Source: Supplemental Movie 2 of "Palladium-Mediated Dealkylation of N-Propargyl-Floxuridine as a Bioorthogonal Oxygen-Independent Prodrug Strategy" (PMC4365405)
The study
The authors attach a propargyl group to the anticancer drug floxuridine (FUdR, an inhibitor of DNA synthesis) to make Pro-FUdR, and test in cultured human cancer cells how it acts with and without palladium-carrying resin beads (Pd-resins).

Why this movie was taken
It is part of the time-lapse proliferation study. Label-free phase-contrast imaging in an IncuCyte ZOOM inside an incubator (37°C, 5% CO2); no fluorescent marker. Four labelled panels: Pd-resins alone (top left), Pro-FUdR alone (top right), Pd-resins + Pro-FUdR (bottom left), unmodified FUdR (bottom right). The cells are HCT116 colorectal or BxPC-3 pancreatic cancer cells; the file does not say which. Drug or prodrug was 10 µM for HCT116 or 3 µM for BxPC-3; resins 0.67 mg/mL. The large spheres are the resins, about 150 µm in average diameter. Wells were imaged every 3 h for 5 days (120 h), which fits the 41 frames. No clock or scale bar is seen.

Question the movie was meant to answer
How do cell number, coverage and appearance change over time under each of the four treatments?

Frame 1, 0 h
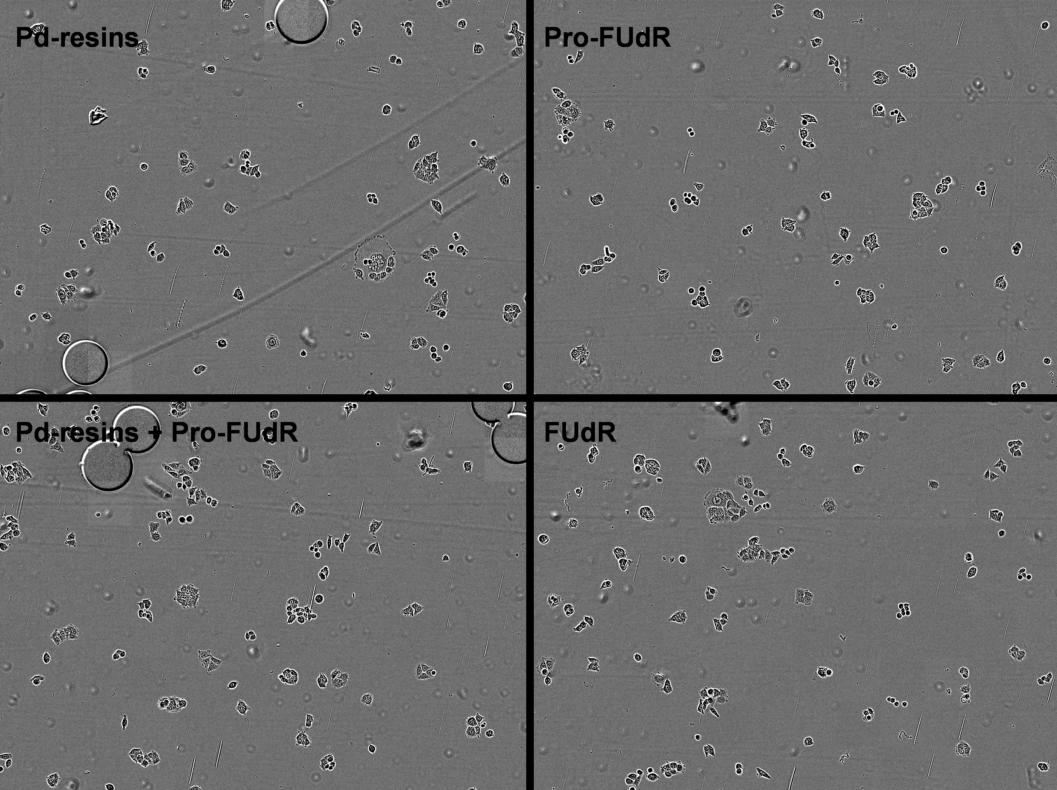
These are human carcinoma cells, epithelial in origin, growing attached to plastic. Such cells normally spread, divide about once a day and keep contact with their daughters, so single founders become islands that merge into a sheet. Each division requires an S phase supplied with thymidine nucleotides. From other work, FUdR is phosphorylated inside cells by thymidine kinase to FdUMP, which blocks thymidylate synthase; without dTMP, replication stalls and cells arrest or die. The propargyl group of Pro-FUdR is expected to prevent this activation, and palladium in the resins may cleave it off outside the cells. The four wells therefore ask whether metal and prodrug are each harmless alone, and whether together they reproduce FUdR.

At 0 h all four populations are in a similar sparse, early state: single cells, pairs and islands of a few to a dozen cells, with most of the substrate bare. Many cells have adhered and turned angular or flattened, and one cluster in the Pd-resin well is bordered by a broad, thin lamella. Others remain compact and round, probably still spreading, in mitosis or poorly attached; phase contrast alone cannot distinguish these. Resins lie only in the two Pd wells, and cells near them look no different. No treatment effect is visible yet.

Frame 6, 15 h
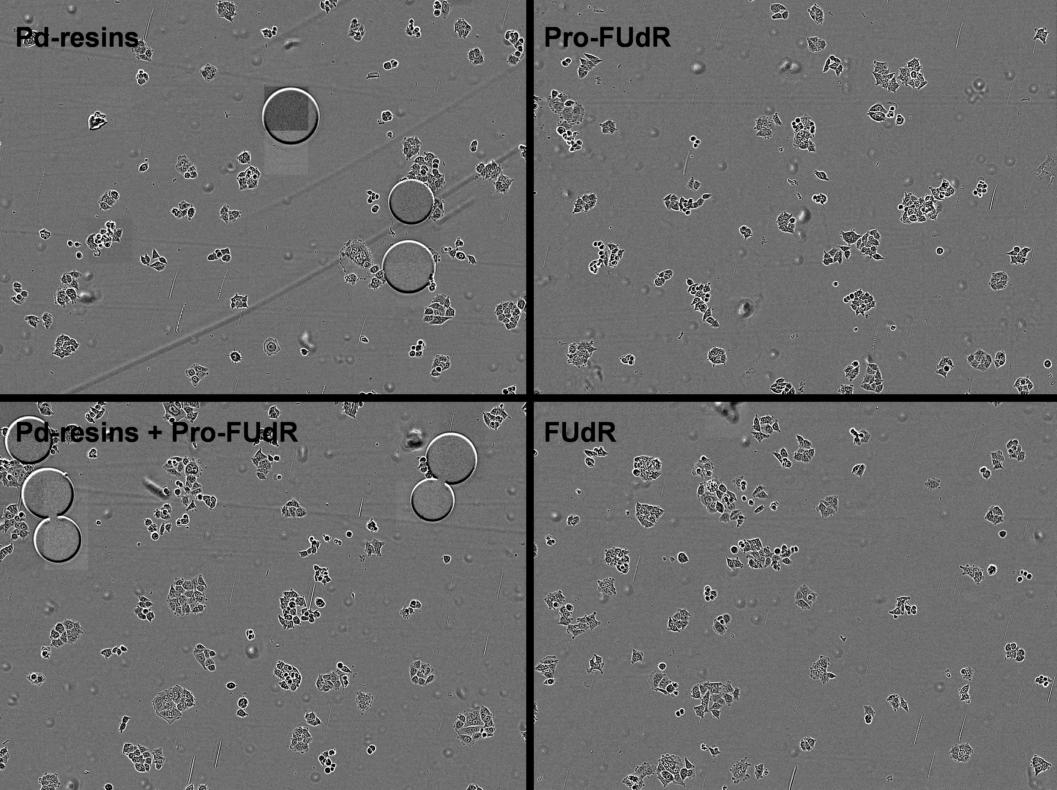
Cells in all four wells are still spreading and adding to their islands, so no treatment has separated from the others yet. Several single cells in the Pd-resin well have become small angular groups, which fits a first round of division. Neighbouring islands in the Pro-FUdR well have enlarged and begun to join. Islands in the combination and FUdR wells have also broadened into multicellular patches, with no obvious wave of rounding or detachment.

Early growth under FUdR does not argue against its action. Thymidylate synthase inhibition stops DNA synthesis, so cells already past S phase can probably still divide once, and stalled cells can keep making protein and enlarging. Larger islands may therefore reflect division, hypertrophy or spreading, which these images cannot fully separate.

The resins shift between time points, especially in the Pd-resin well, so they are loose rather than held by cells. Cells now beside them remain attached, giving no sign of contact toxicity.

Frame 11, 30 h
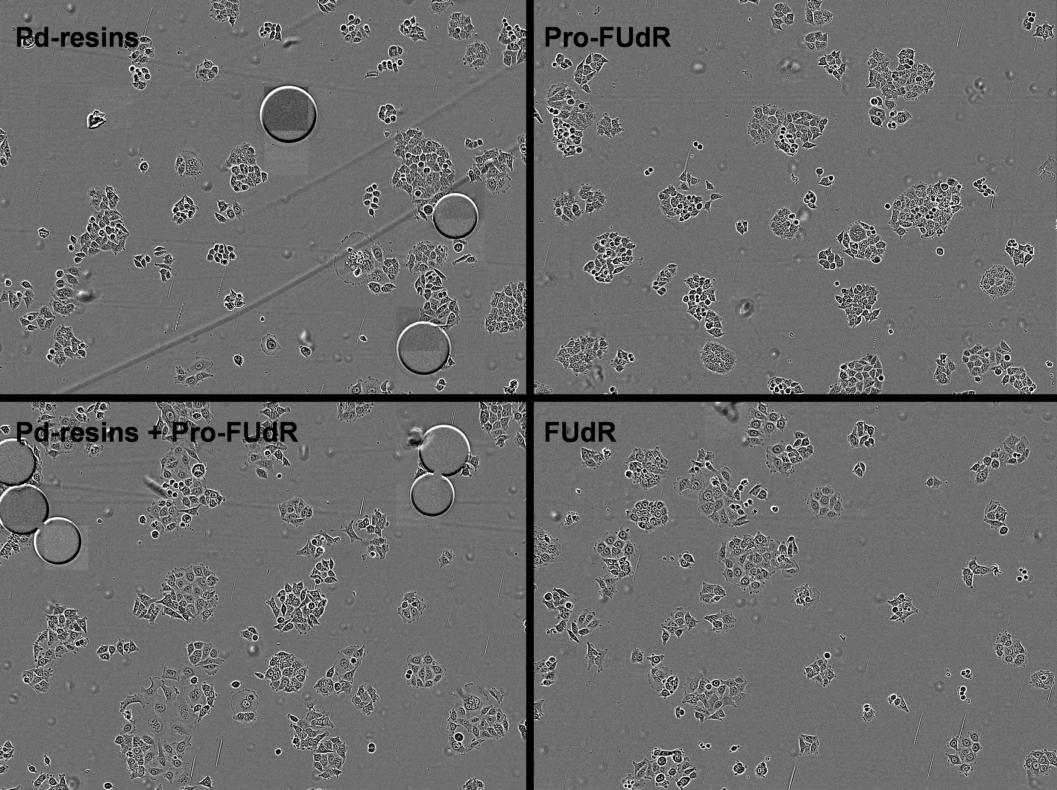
The two control populations keep proliferating, while cells in the combination and FUdR wells are starting to enlarge as well as multiply. With Pd-resins alone, the island beside the upper resin pair grows steadily into a packed patch of many small cells, and cells now form a chain through ground the resins have vacated, so neither the metal nor contact visibly stops growth. Pro-FUdR islands also become larger and denser, which fits a prodrug that stays largely inactive.

In the combination well, several islands hold broader, flatter cells with clearer nuclei; one lower island loosens from about 18-21 h into a wide, thin patch. Some FUdR islands flatten in the same way. This is probably early unbalanced growth: cells short of dTMP stall in S phase but keep making protein. The evidence is tentative, because the Pd-resin well also contains a cluster with a broad lamella, so spreading alone is not drug-specific. No well shows widespread death, and coverage still rises in all four.

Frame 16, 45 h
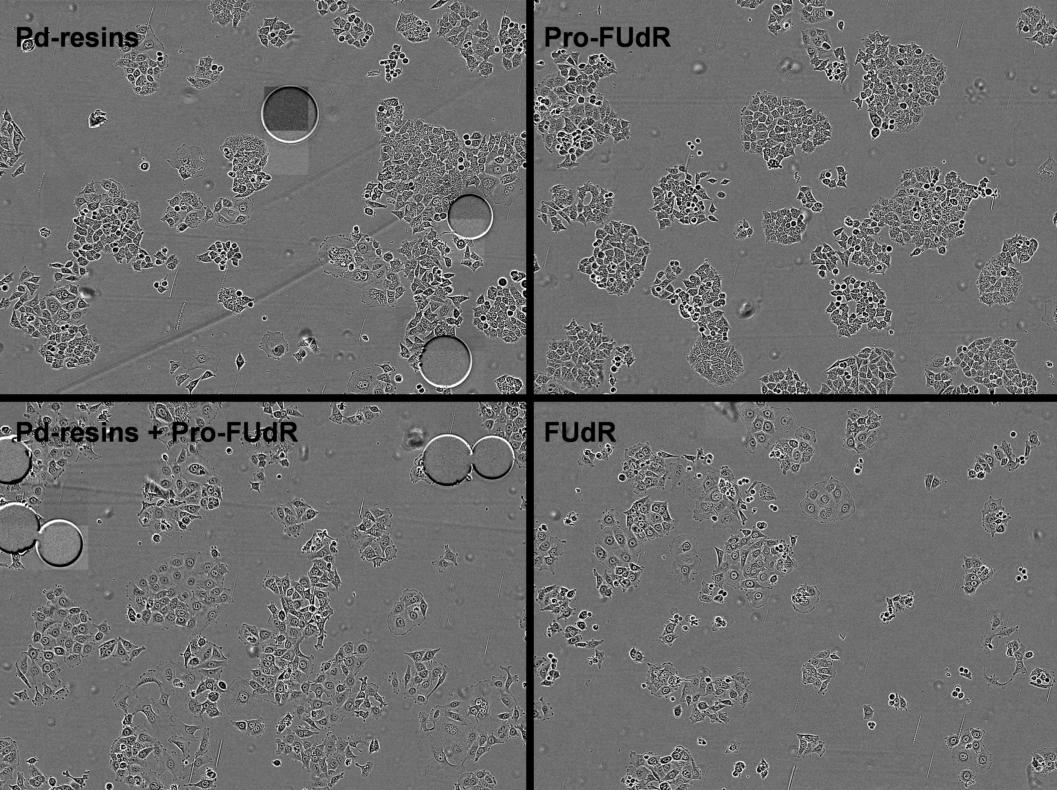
The wells now separate by growth mode: the two control populations are dividing, while cells in the combination and FUdR wells are mostly enlarging. With Pd-resins alone, the packed patch beside the resins steadily fuses with its neighbours into a sheet of small, tightly joined cells, some directly against resin. Pro-FUdR islands also expand and merge, keeping small cells; the round, bright ones among them are probably in mitosis, though dying cells can look similar.

In the FUdR well, coverage has nearly stalled at about 30%. One small compact island of about eight cells opens into broad, flat cells with distinct nuclei: its area grows about 1.8-fold without gaining cells, strengthening the case for unbalanced growth: DNA synthesis blocked, protein synthesis continuing. Combination islands likewise loosen into spread, angular cells, consistent with palladium releasing active FUdR. Their coverage still increases, probably from spreading and residual division, and cells far from resins are affected too, as expected if released drug diffuses through the medium.

Mass detachment is absent, so arrest still dominates, but killing has probably begun: at about 39-45 h parts of a few small FUdR islands contract into tight clusters of bright beads while their neighbours stay spread.

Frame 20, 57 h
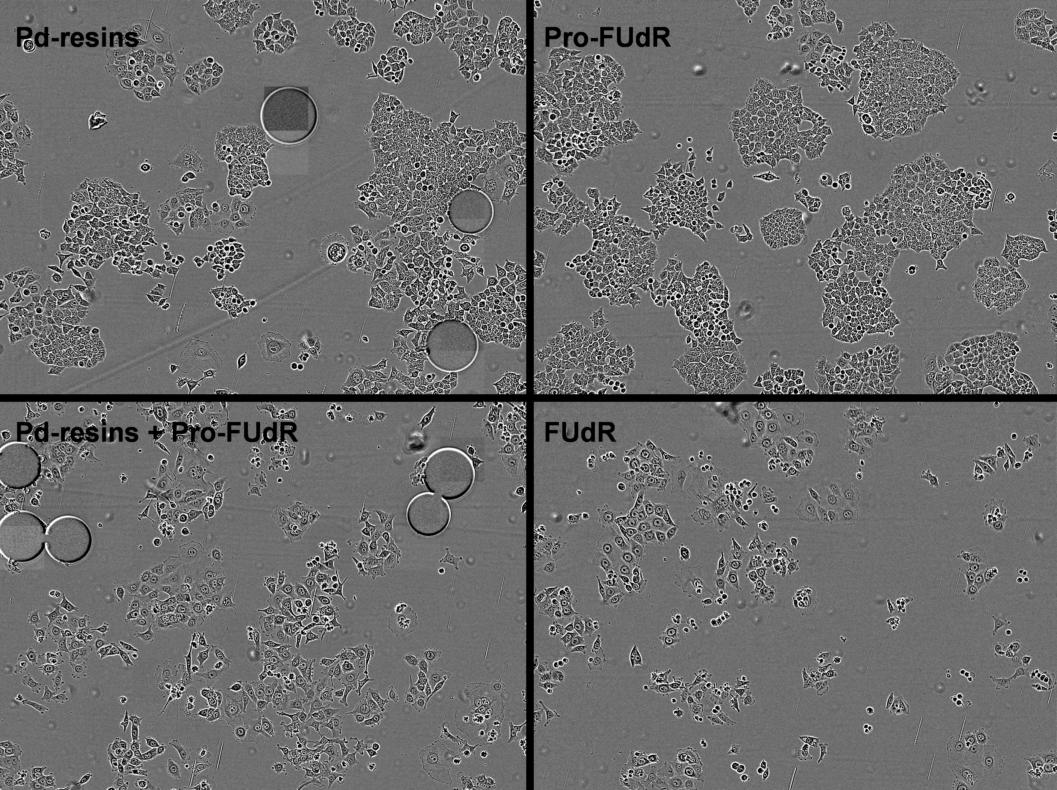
The two control populations keep dividing, while cells in the combination and FUdR wells stop gaining ground, passing from enlargement into loss of cohesion and more death. With Pd-resins alone, the packed sheet tightens, fills gaps around the resins and fuses with the island beside the lower one. Pro-FUdR islands become denser and join across former gaps, so prodrug activation without palladium still looks minimal.

FUdR coverage stays flat near 30% as the large central island breaks into smaller groups and angular single cells. Combination coverage levels off at about 48-54 h, at roughly one and a half times the FUdR value, and only then turns down; its islands thin, and the very broad cells low in that well retract. More small round, bright cells lie among them; with no lasting gain in coverage, these are more likely dying or detaching than dividing, though phase contrast cannot prove it. From other work, FUdR both depletes dTTP and lets dUMP and FdUMP enter DNA (PMC11249241), so stalled forks and misincorporation probably both cause damage. Many enlarged cells remain attached, so the loss is gradual.

The very large cell or cluster with a broad lamella in the Pd-resin well, present since 0 h, pulls in that lamella from about 48 h and is rounded by 57 h, but its neighbours keep growing.

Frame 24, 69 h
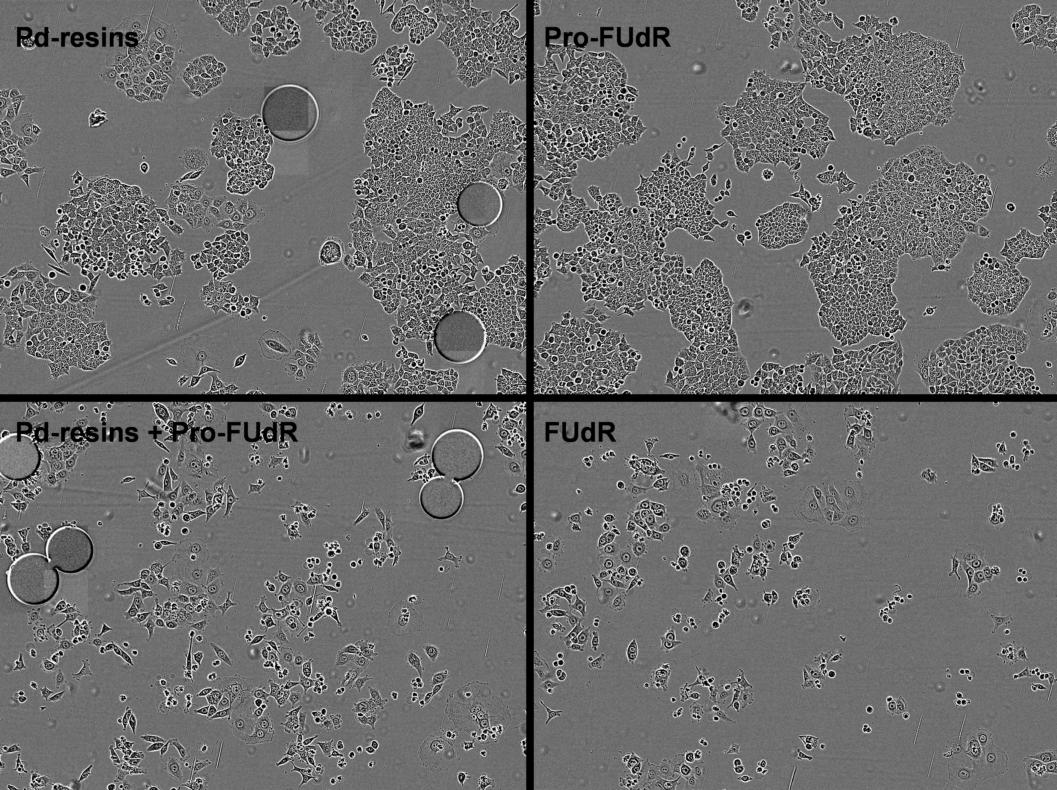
Death now overtakes arrest in the combination and FUdR wells, while the two control populations keep dividing. In the combination well, a small island of flat, joined cells rounds up into a cluster of bright beads, mostly after 63 h, and the broad central island thins to angular and spindle-shaped single cells. Some bead-like clusters there persist for the full 12 h without respreading, far too long for normal mitosis, so they are probably dying cells, perhaps apoptotic. FUdR islands break down the same way.

Survivors diverge: a few cells in both wells still lie very flat, with wide, thin margins, so the retraction noted at 57 h was not general. Cells probably differ in when they stalled and how much replication damage they tolerate.

With Pd-resins alone, islands thicken and the sheet still abuts the resins; the rounded cell or cluster stays round. Pro-FUdR islands join into larger, tightly packed sheets. Only the combination reproduces FUdR's effect.

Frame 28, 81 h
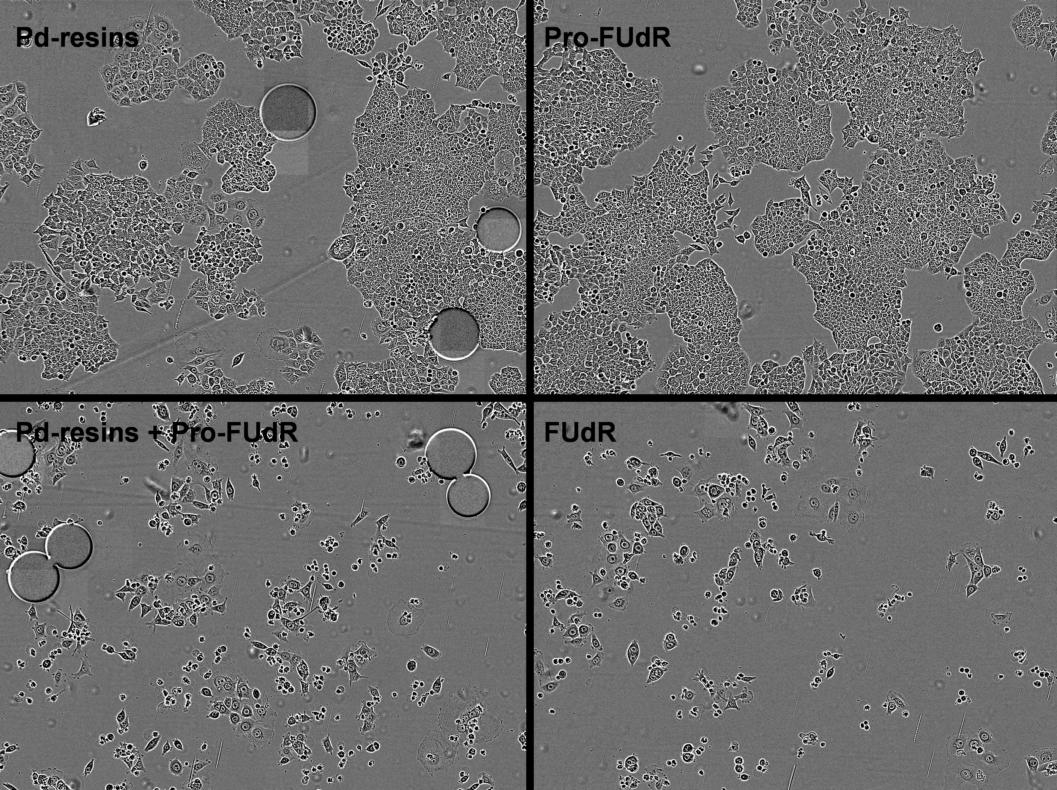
The control populations keep expanding into bare ground while the combination and FUdR wells lose cover without regrowth. With Pd-resins alone, cells now cover about 60-65% of the field. The large sheet fills much of the bare ground between its resins, and its interior cells become smaller and more tightly packed, as expected when division outpaces outward spreading. Its edge also reaches the rounded cell or cluster, which puts out short processes at about 75 h and elongates against the sheet, so it was probably alive rather than dying. Pro-FUdR islands join into large connected sheets covering about three quarters of the field, with a wide central gap and several smaller ones still open.

A small Pd-resin group of about a dozen flat cells shows several bright, round cells at 72 h, then spread cells again by 75 h and visibly more of them by 81 h, so this was probably a burst of mitosis. In the combination and FUdR wells, many bead-like clusters instead persist while spindle-shaped and angular cells dwindle, which strengthens the case for death. Loss is slow and uneven: some survivors remain large and flat with distinct nuclei, probably arrested, and none visibly founds a new colony.

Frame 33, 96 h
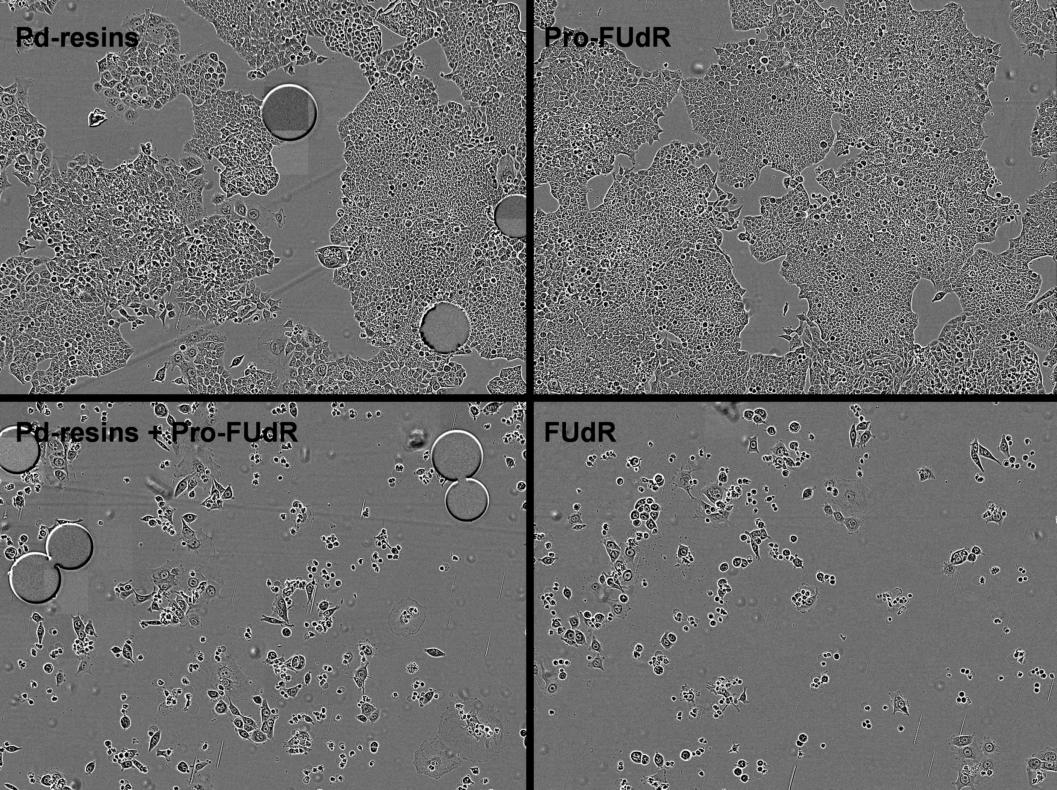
The two control populations keep dividing and spreading, while the treated survivors are still being lost slowly. With Pd-resins alone, cells cover about three quarters of the field. The separate islands left of the main sheet fuse into one, and the lower island broadens and widens its junction with the main sheet beside the lower resin. The small group that rounded up at 72 h does so again at 87 h and is spread once more by 90 h, which fits partly synchronous sister cells dividing about 15 h apart. The main sheet's free edge advances only a little while its interior stays finely packed, so added cells are probably absorbed by crowding as well as spreading. Cells also occupy ground vacated by the shifting right-hand resin. Pro-FUdR cells narrow the central gap, seal several smaller ones and cover nearly 90%, so even after four days the prodrug shows little sign of activation without palladium.

In the FUdR well, an angular, spread group draws together at 90-96 h into a compact cluster of smooth cells with visible interiors. That is retraction, which need not mean death; the clusters of small bright beads elsewhere are stronger signs of dead or fragmented cells. Spindle-shaped cells thin out among persistent beads in the combination well. Several broad, flat cells there keep their wide margins, probably as non-dividing survivors. No recovering colony is visible in either well.

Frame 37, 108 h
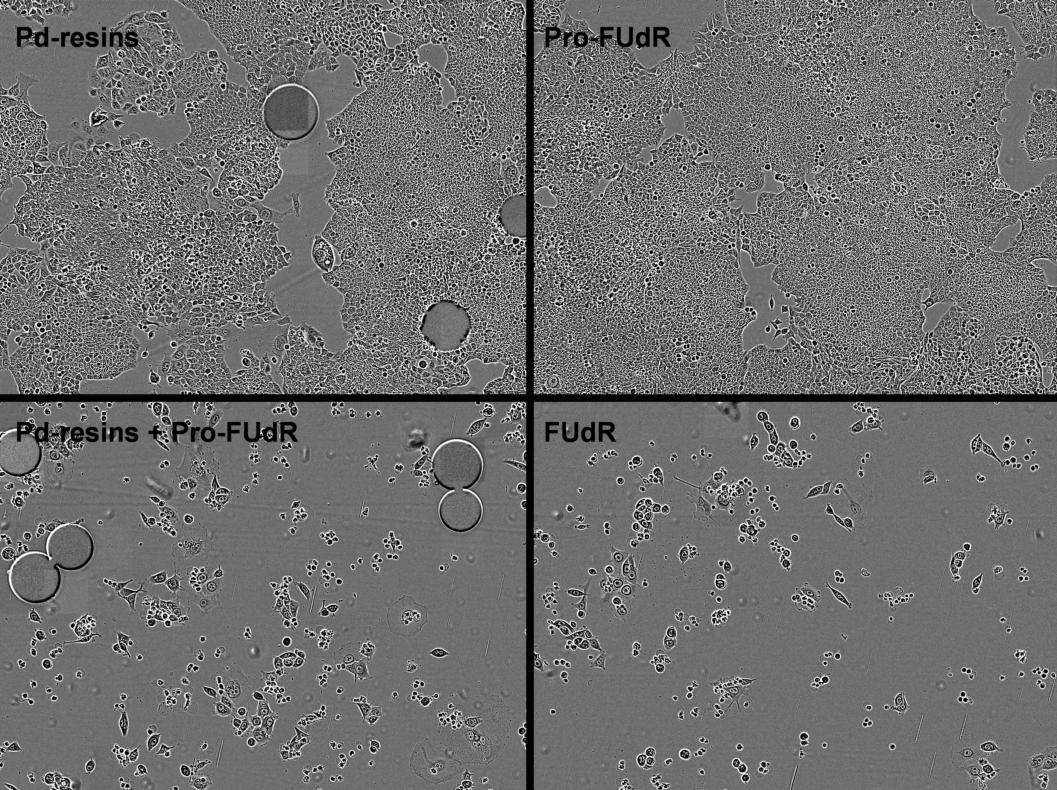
The two control populations are still growing, now mainly by sealing gaps, while the treated wells have settled into a nearly stable remnant. Pro-FUdR cells cover about 94% of the field: they reduce the central gap to a small opening and nearly close the smaller ones beside it, with the sheet finely packed throughout. With Pd-resins alone, the main sheet's ragged front advances on the bare channel, and the lower island, already joined to it beside the lower resin, fills in along the channel's lower end. The large cell or cluster at that front keeps its compact shape but swings round to lie along the edge, probably pushed or pulled by advancing neighbours.

In the combination and FUdR wells, bead-like clusters persist and net loss is small, so most of the vulnerable cells have probably already died. The survivors are not inert: the FUdR group that had contracted by 96 h spreads again by 99 h and goes on rearranging, so compaction alone was not death. Other FUdR cells lengthen into spindles or extend long, thin processes. Arrest evidently leaves their cytoskeleton and adhesion working. Very flat cells also remain in the combination well, but neither well shows a regrowing colony.

